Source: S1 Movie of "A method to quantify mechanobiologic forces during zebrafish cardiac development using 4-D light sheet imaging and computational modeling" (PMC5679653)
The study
The authors image beating hearts of living zebrafish embryos, 4 days post fertilization, by light sheet microscopy, extract the moving inner wall (endocardium) of the ventricle, and use it to simulate blood flow in wild type and treated fish.

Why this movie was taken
It checks the motion-extraction step. The ventricle surface is segmented at one cardiac phase (typically mid-diastole), then deformed through the cycle using displacements from image registration. Grey: light sheet image of Tg(cmlc:gfp) fish, with GFP in heart muscle. Yellow: computed endocardial surface, with inlet and outlet artificially extended; which end is which is not labelled. Four panels give different views. The caption does not say whether the fish is wild type or treated. About 100 volumes were acquired per cardiac cycle; hearts typically beat 120-150 times per min. No clock or scale bar is shown.

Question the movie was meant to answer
How does the ventricle surface move, and how does the computed surface compare with the image edges in each view?

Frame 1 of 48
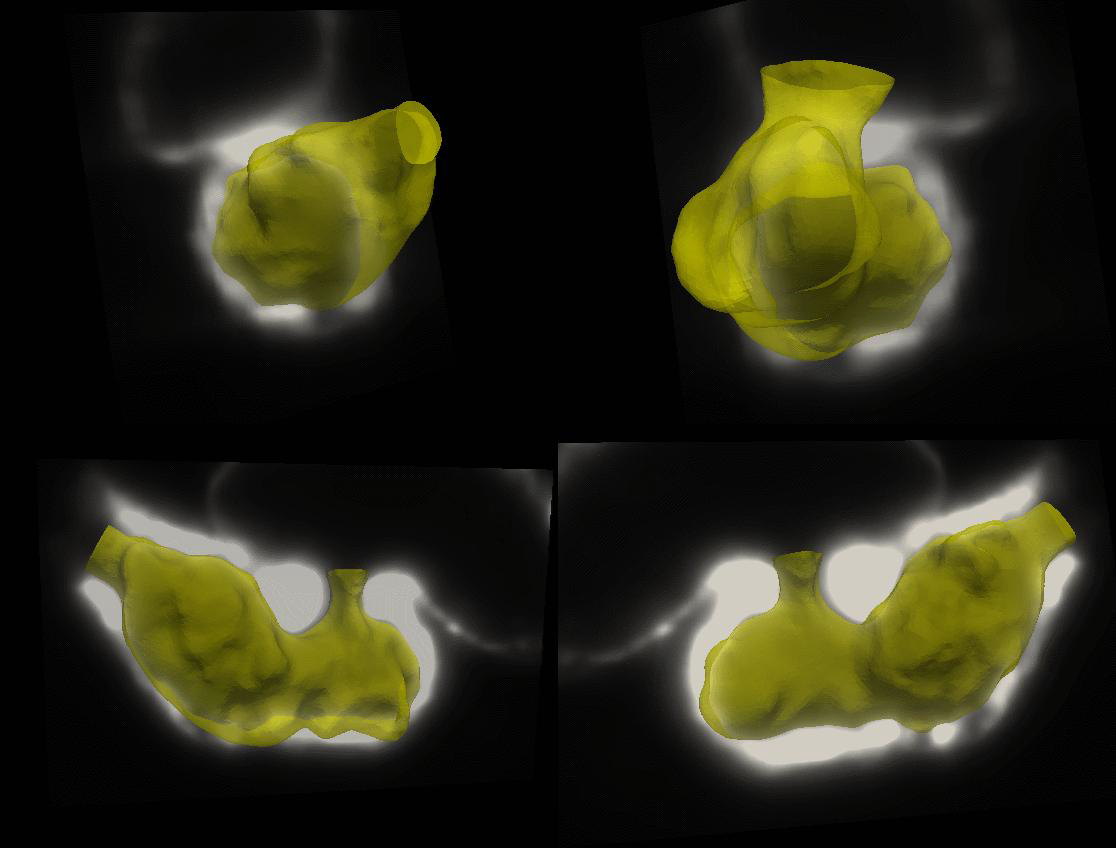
The 4-day zebrafish ventricle is a muscular pump: GFP-expressing cardiomyocytes form its wall, and the endocardium, an unlabelled inner sheet, lines the blood-filled lumen. Each beat, the myocardium shortens to eject blood through the outflow tract, then relaxes to let atrial blood in through the atrioventricular canal, with valves favouring one-way flow. By this age trabeculae, muscular ridges, normally project inward, and the endocardium drapes over them. The computed surface stands in for that lining, and the experiment tests whether registration carries it faithfully through contraction and filling, since its motion will drive the flow simulation.

Here the ventricle is probably already part-way through a contraction, although one frame cannot give the phase: its myocardium is thick and continuous along the rounded end and floor, and the bent lining is creased, plausibly over trabeculae. In both lower views the surface lies largely along the inner edge of the myocardium. One narrow neck passes between two thick masses of GFP-positive muscle toward a large dark space bounded by a thin wall. That space is probably the atrium, which would make this neck the inlet, and its wide, smooth outline suggests an atrium relaxed and filling, as expected during ventricular systole. In the upper views the surface extends well past the myocardial ring, but a 3-D surface crossing an image slice would do this even with perfect tracking.

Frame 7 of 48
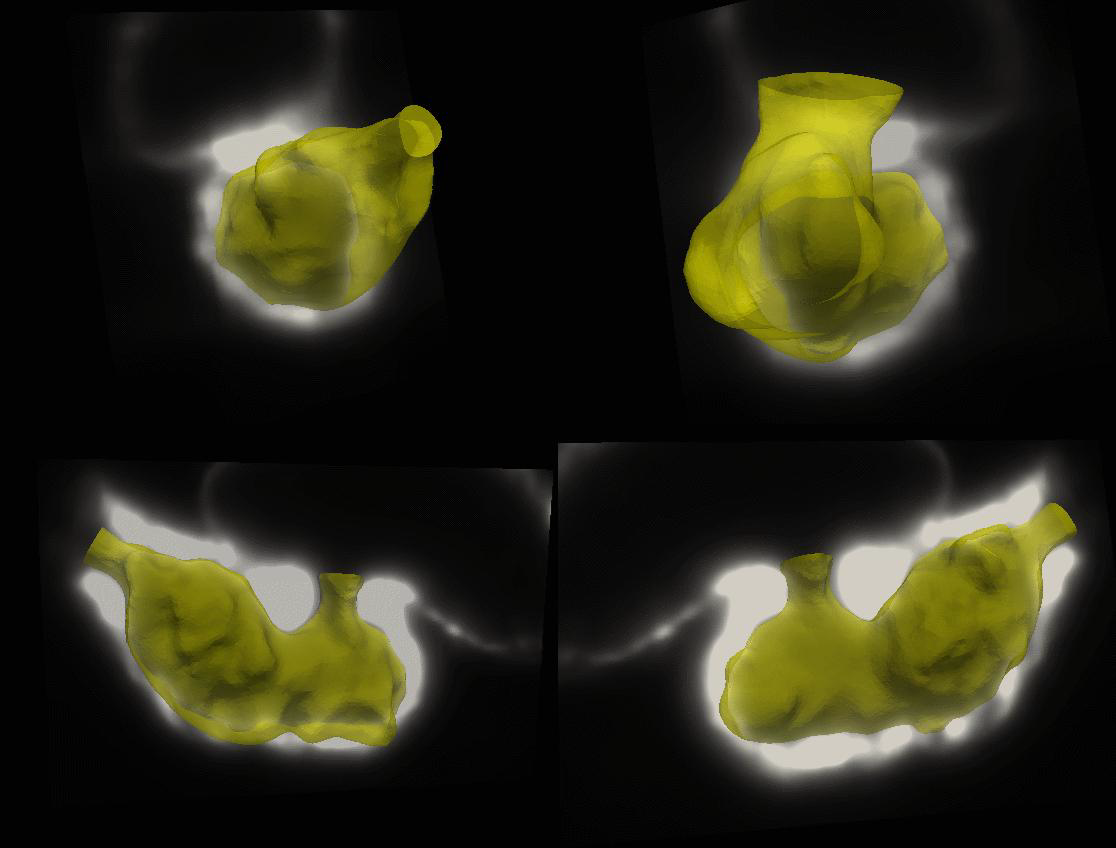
The ventricle is now late in systole: its cardiomyocytes are still shortening, but the lumen loses little more, its outline shrinking only about 3% (of its fullest size) over these frames in each view and ever more slowly. The remaining motion is uneven. In both lower views, the rounded end of the chamber beside the probable inlet moves inward most, and its outer myocardial edge moves with it, so the wall itself is travelling. The end bearing the other opening shifts much less, perhaps because it is tethered there.

That other neck, the likely outlet, does change width: it narrows by about a quarter, and the space between the GFP-positive flanks narrows too, so this is not only an artefact of the artificial extension. A falling ejection pressure would let a stretched outflow root recoil in this way. The inlet neck and its flanking muscle are drawn toward the outlet end, and in the upper right view the neck also descends toward the chamber. The large thin-walled space widens slightly, as expected if it is an atrium refilling while the ventricle contracts. Neither valve motion nor blood flow is visible.

The computed surface follows the inward-moving wall closely in the lower views, though it still slightly overlaps the myocardium at the rounded end.

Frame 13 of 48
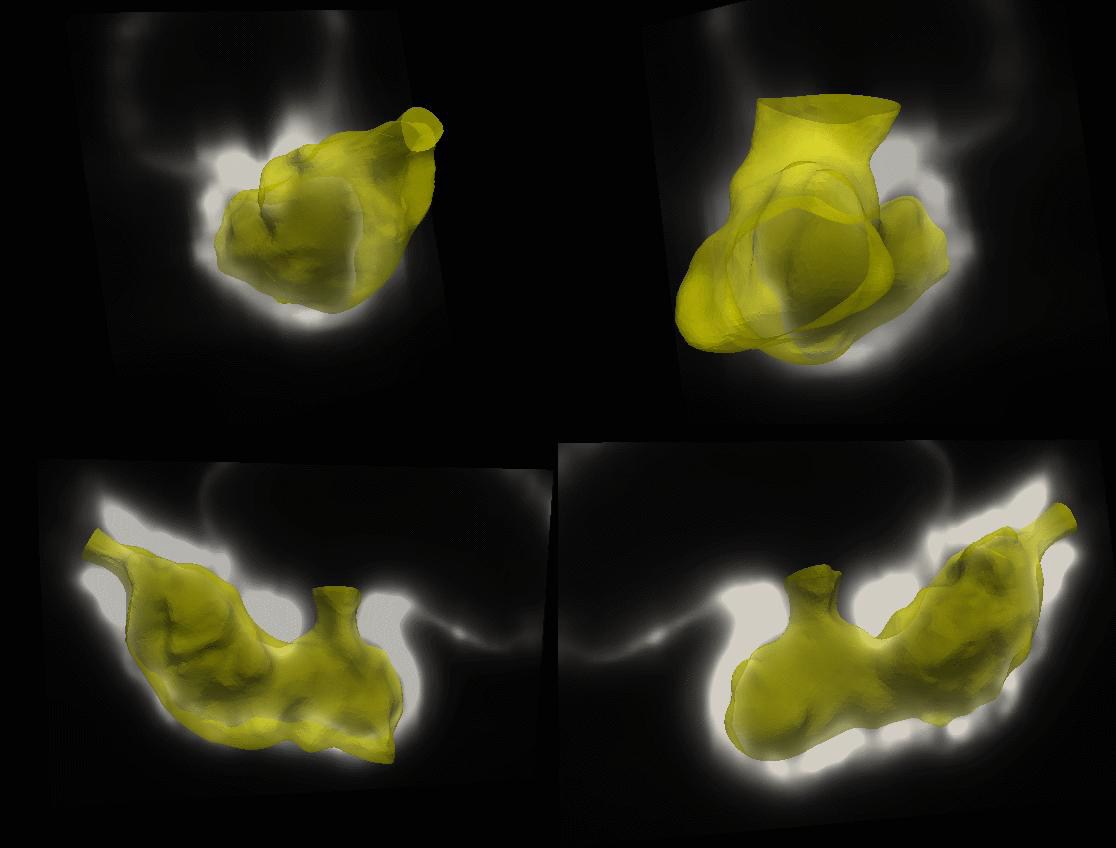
The ventricle is now near the end of systole: its lumen shrinks only slightly further, mainly by narrowing between its inner and outer curvatures. The outlet neck slims to a little over half its width at frame 1 and then nearly stops changing, while the inlet neck broadens, so ejection is probably almost over. The inlet descends toward the chamber together with its flanking muscle, and the muscle between the two necks shifts down and toward the outlet, deepening the fold in the lining. In the lower right view the mid-floor of the lining also rises while the outer myocardial edge barely moves. Inward thickening of the wall and trabeculae as cardiomyocytes shorten would explain this.

Shrinkage is not uniform: the lower part of the rounded end no longer leads inward motion and instead bulges slightly outward. Blood displaced from the narrowing middle, or the chamber twisting, could do this.

The computed surface tracks the inner curvature well. In the lower left view, though, it draws out into a sharp corner overlapping the floor myocardium, which may be registration error rather than real endocardial shape.

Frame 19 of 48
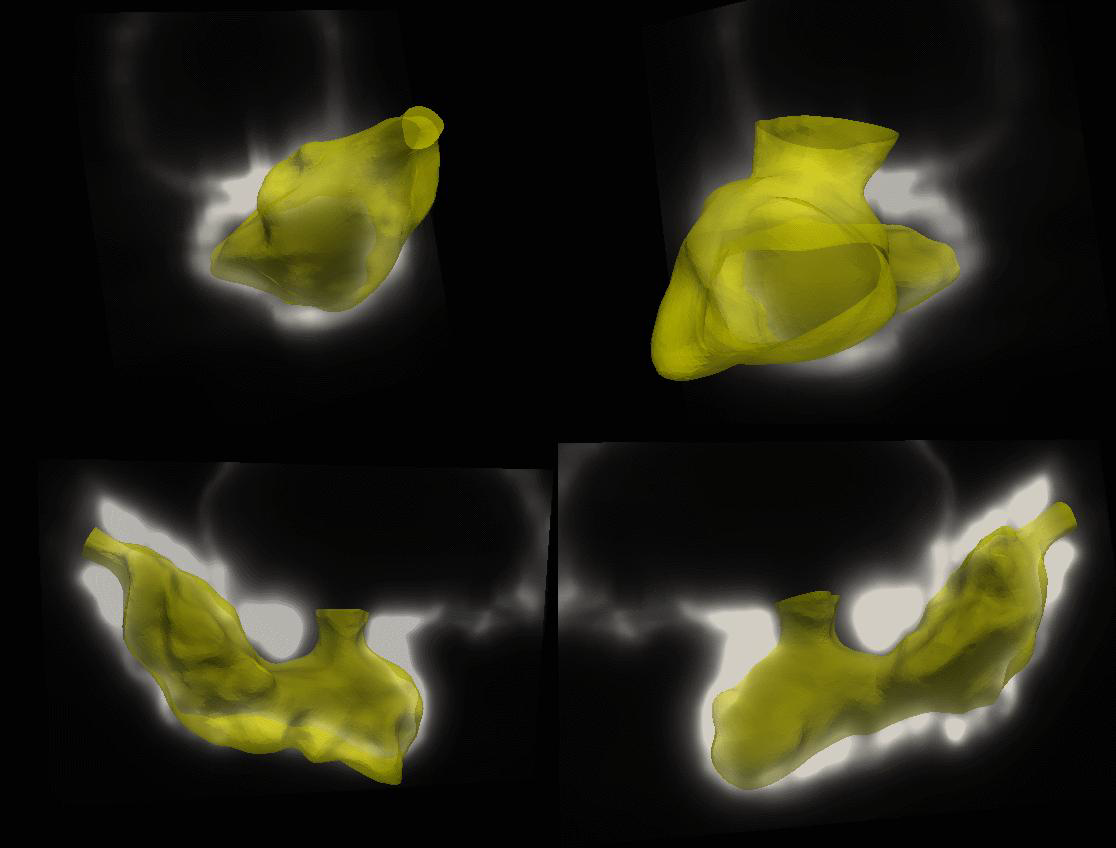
The ventricle reaches its smallest size about two frames before this one and then turns toward filling. Until then it keeps flattening between inlet and floor: the inlet, its flanking muscle and the rounded muscle mass between the necks descend, the middle of the lumen narrows, and the outlet-side half becomes slim and creased. In the upper views one side lobe tapers into a wedge, while in the upper right view the opposite lobe lengthens. In the last two frames the descent of the inlet slows almost to a stop and the rounded end beside it spreads outward, while the outlet-side half stays near its minimum and the outlet keeps its narrowest width.

At the rounded end the lining moves out further than the outer myocardial edge, so the GFP-positive rim thins, as expected if blood entering through the broadened inlet stretches relaxing muscle; twisting or surface overlap could add to it. The presumed atrium supports early filling: its far wall edges into view and its floor flattens and becomes mottled, probably because it is starting to contract. Flow is not visible, so late redistribution of blood inside the ventricle remains possible.

The surface follows the inner curvature closely, but the sharp corner in the lower left view persists, so its exact shape remains doubtful.

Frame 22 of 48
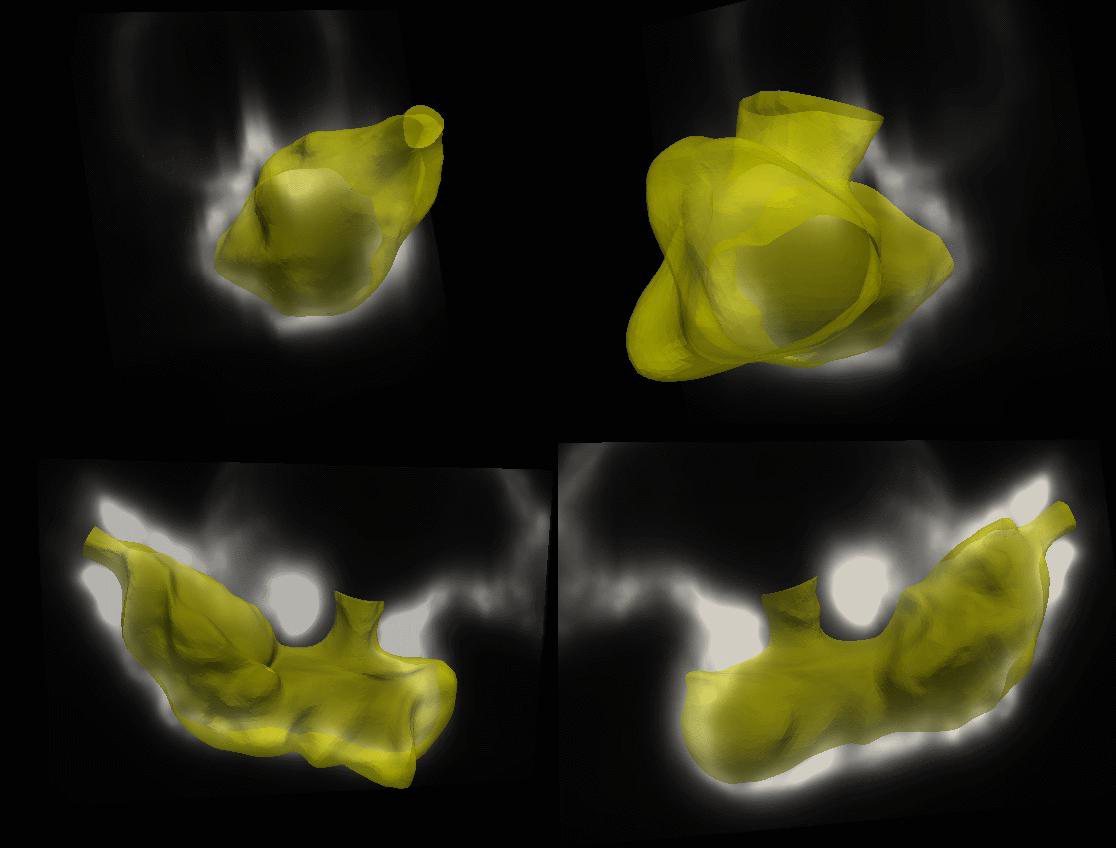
The ventricle is now clearly filling in diastole. The rounded end beside the inlet balloons out first and fastest, then its edge slows as the inlet rises, leans toward that end and reverses its descent. The muscle mass between the necks rises too, and fullness reaches the outlet-side half last, where the floor lining moves outward. An inlet-to-outlet order fits blood arriving from the atrium.

The presumed atrium supports this: its wall grows brighter, thicker and more folded, as expected if its cardiomyocytes are shortening and pushing blood into the relaxed ventricle. In zebrafish larvae, atrial contraction is the main determinant of ventricular filling (PMC8771564), which fits the two changes coming together here. Flow and valves remain unseen.

The computed surface follows the inner curvature and most of the floor, but in the lower left view it forms a square shoulder at the rounded end with little distinct muscle outside it. Stretch-thinned myocardium, surface overlap or tracking overshoot could explain this.

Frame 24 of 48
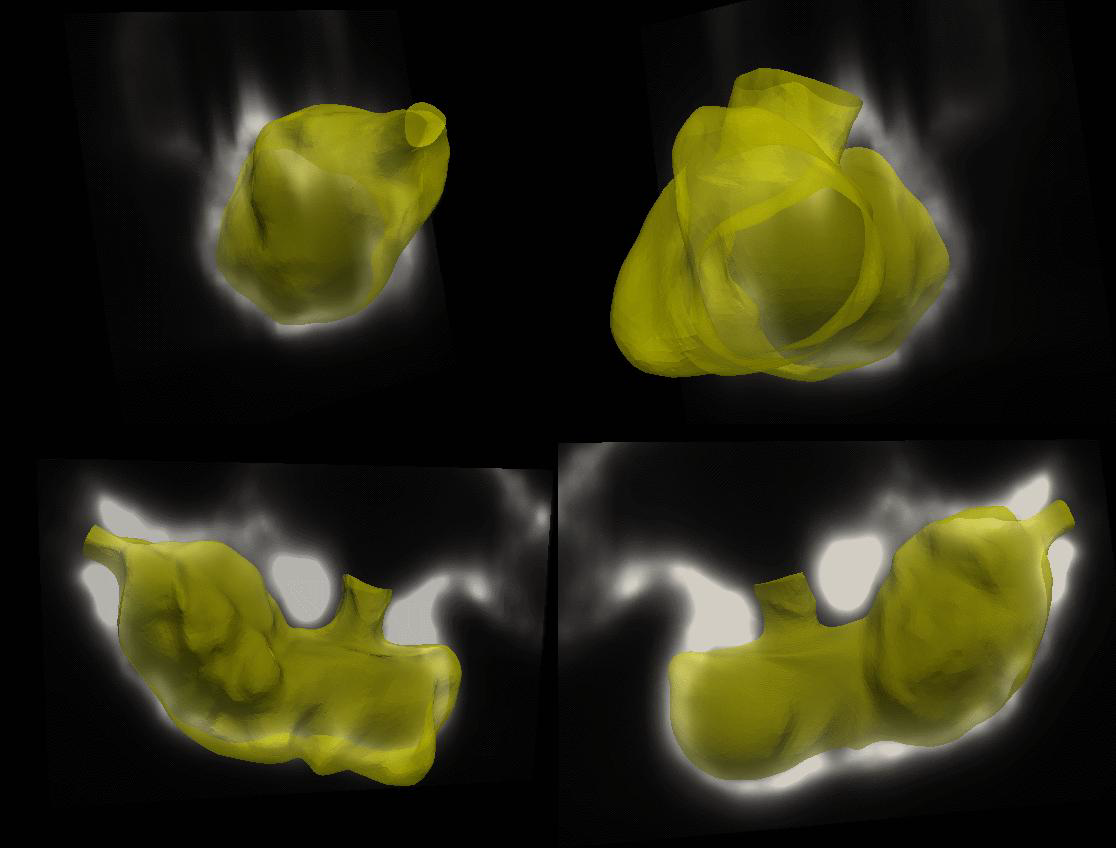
The outlet-side half of the ventricle now fills rapidly. Its roof, nearly straight between the outlet and the muscle mass at frame 22, bulges first beside that mass and then domes along its length. The floor beneath also moves outward, while its GFP-positive rim thins, as expected if incoming blood stretches relaxed myocardium. The rounded end expands less, so the filling front has probably passed from inlet to outlet, as the previous note suggested. In the upper views, the notch between lobes opens as the tapered lobes round out.

The inlet and the muscle between the necks keep rising, and the presumed atrial floor beside the inlet becomes thicker and more hooked, consistent with continued atrial contraction. The outlet stays nearly fixed.

The computed surface follows the floor well. Its new dome overlaps the roof's blurred muscle, which also shifts outward, so the expansion looks real but its exact edge is uncertain. The square shoulder softens, though muscle outside it remains indistinct.

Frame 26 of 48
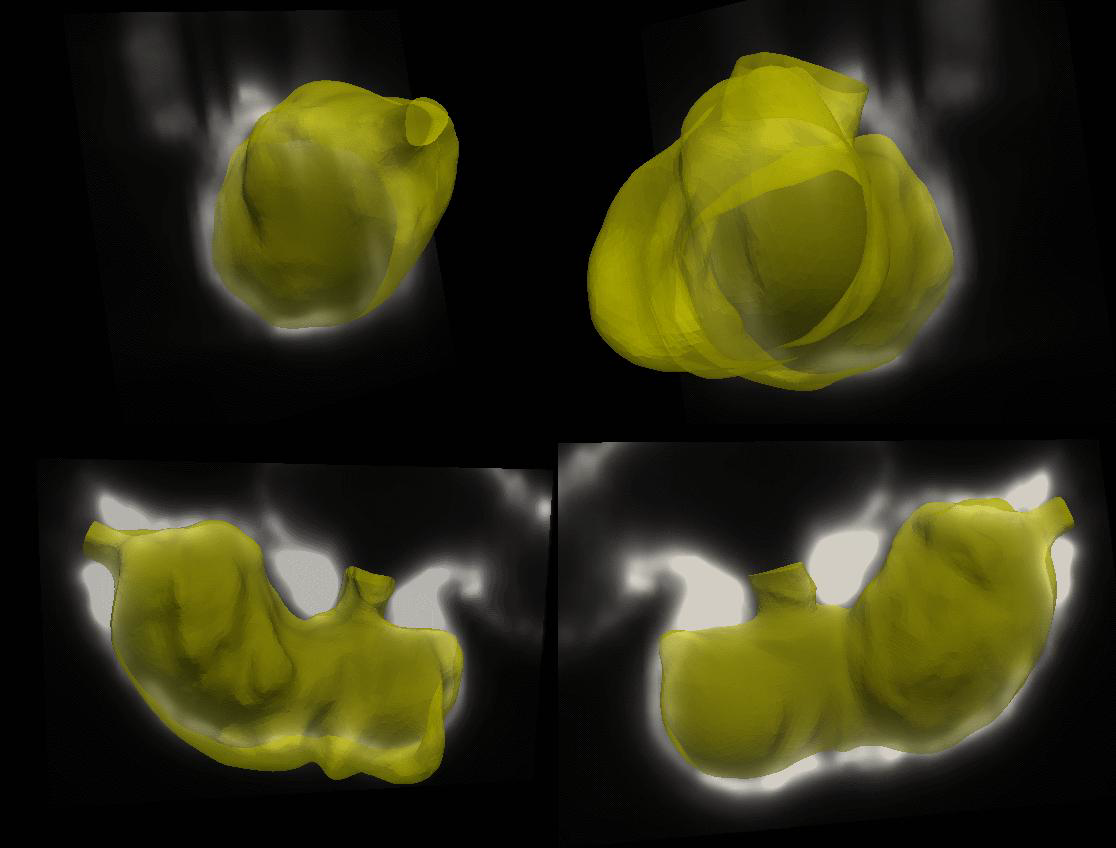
The ventricle keeps filling, and the whole chamber now takes part. The outlet-side roof domes higher and the outer curvature beside it moves outward, while the roof at the rounded end and below the inlet also lifts. The inlet neck consequently looks shorter and broader at its base, and the fold between the necks opens. In the upper right view, the tapered lobe broadens into a rounded one, mostly late in the interval. This fits pressure from incoming blood unfolding relaxed myocardium, though twisting could contribute.

The muscle between the necks becomes more wedge-shaped, and a thin arc of GFP-positive wall now runs from it around the presumed atrial space. The atrial floor on the other side of the inlet draws into a compact knob. Both fit continued atrial shortening, although tissue shifting into the plane could also reveal the arc.

The outlet barely moves. The computed surface follows the rising roof and outer curvature closely, but its faceted lower edge at the rounded end still lacks a clear muscle boundary.

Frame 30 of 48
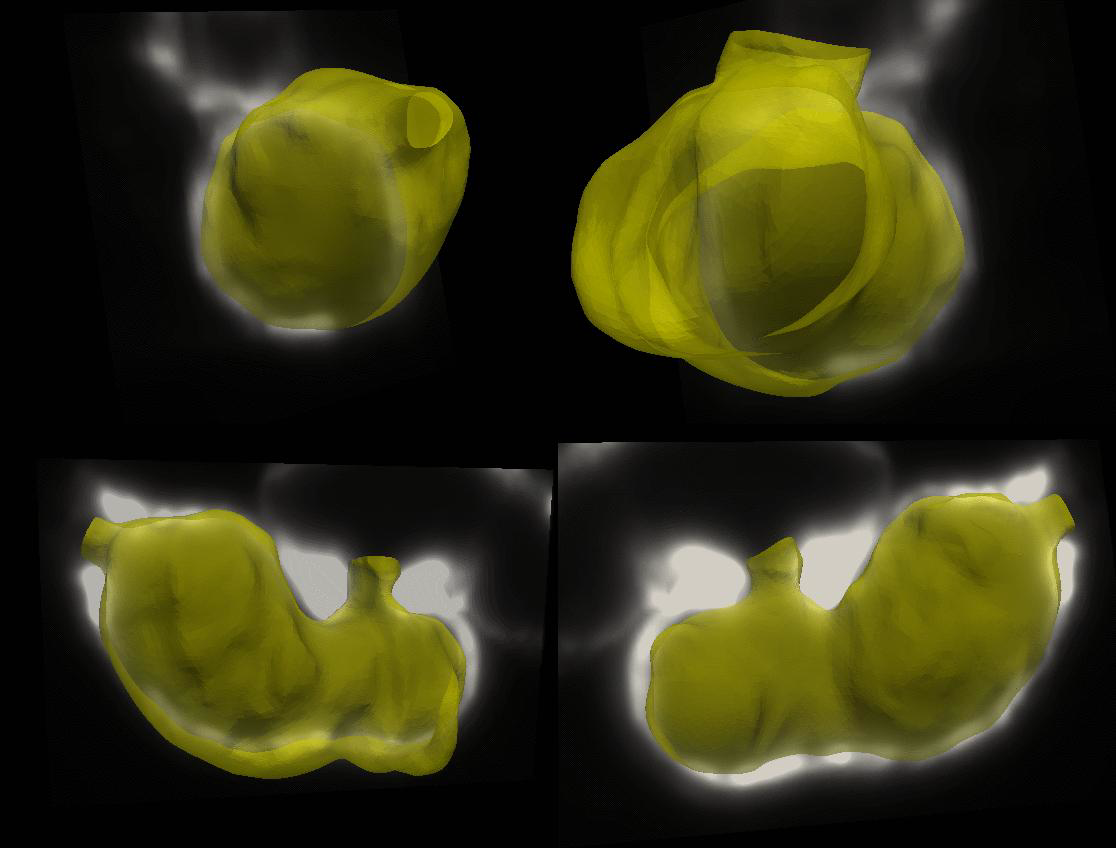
The ventricle is approaching its fullest state: both ends still expand, but most of the change comes early and the shape barely alters by the end, as expected when atrial emptying runs out or stretched muscle resists further filling. The outlet-side outer curvature and the rounded end spread outward while the floor bumps smooth out. The inlet keeps rising, and its neck becomes longer and straighter, reversing the systolic descent. The muscle between the necks draws into a wedge beside it. The outlet neck begins to widen, with the GFP-positive flanks beside it drawing apart and its lower flank thinning. Because the lumen is still growing, this is probably stretch of the outflow root by the filling chamber rather than ejection.

On the other side of the inlet, the atrial floor's knob folds down against the flanking muscle, and the wall beyond it becomes a thin, faint arc. The atrium may be ending its contraction and beginning to stretch again, but tissue sliding through the plane could look similar.

The computed surface improves at the rounded end: the square shoulder becomes a curve, and a distinct muscle rim now lies outside it. The earlier corner was therefore probably at least partly overlap or tracking error, though its lower edge remains angular.

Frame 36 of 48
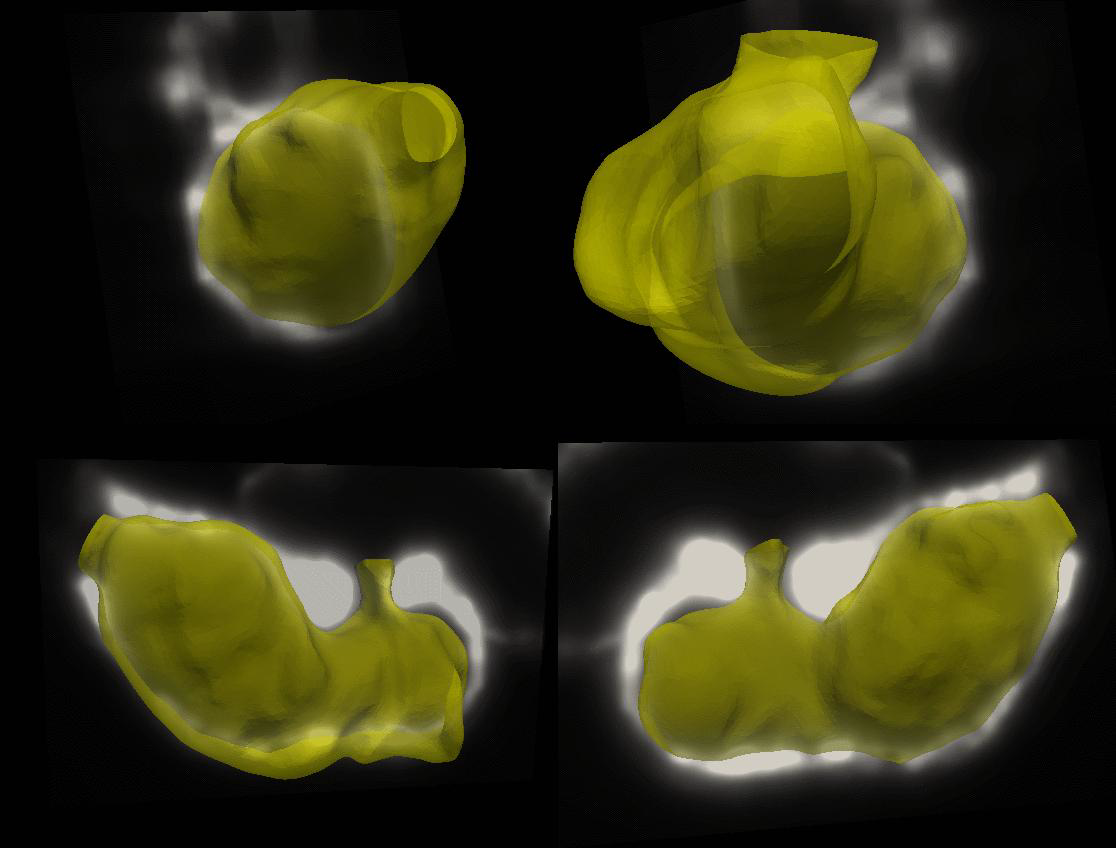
The ventricle has passed its fullest point, a few frames before this one, and is starting to contract, with its inlet tightening while its outlet widens further. The inlet neck narrows by about a quarter to a third and stops rising. The muscle between the necks rounds up from a wedge into a blunt mass, as shortening cardiomyocytes would, and the opposite flank joins the end wall in a smooth, thick arch. The outlet-side roof sinks and its outer curvature flattens, while the floor of the rounded end lifts even as its side creeps outward.

The outlet goes on widening in both lower views, in the gap between its GFP-positive flanks as well as in the computed neck, and an opening in the upper left view enlarges too. The widening began while the chamber was still filling, so stretch of the outflow root probably started it and rising pressure may now continue it. A tightening inlet and widening outlet at the onset of contraction support my inlet and outlet assignments, though artificial extensions make the neck ends less reliable. The presumed atrial arc broadens, consistent with relaxation and refilling. Valves remain unseen.

The computed surface follows the outlet-side wall well, but a dark gap opens beneath the arched muscle beside the inlet, from lagging registration or real unlabelled space.

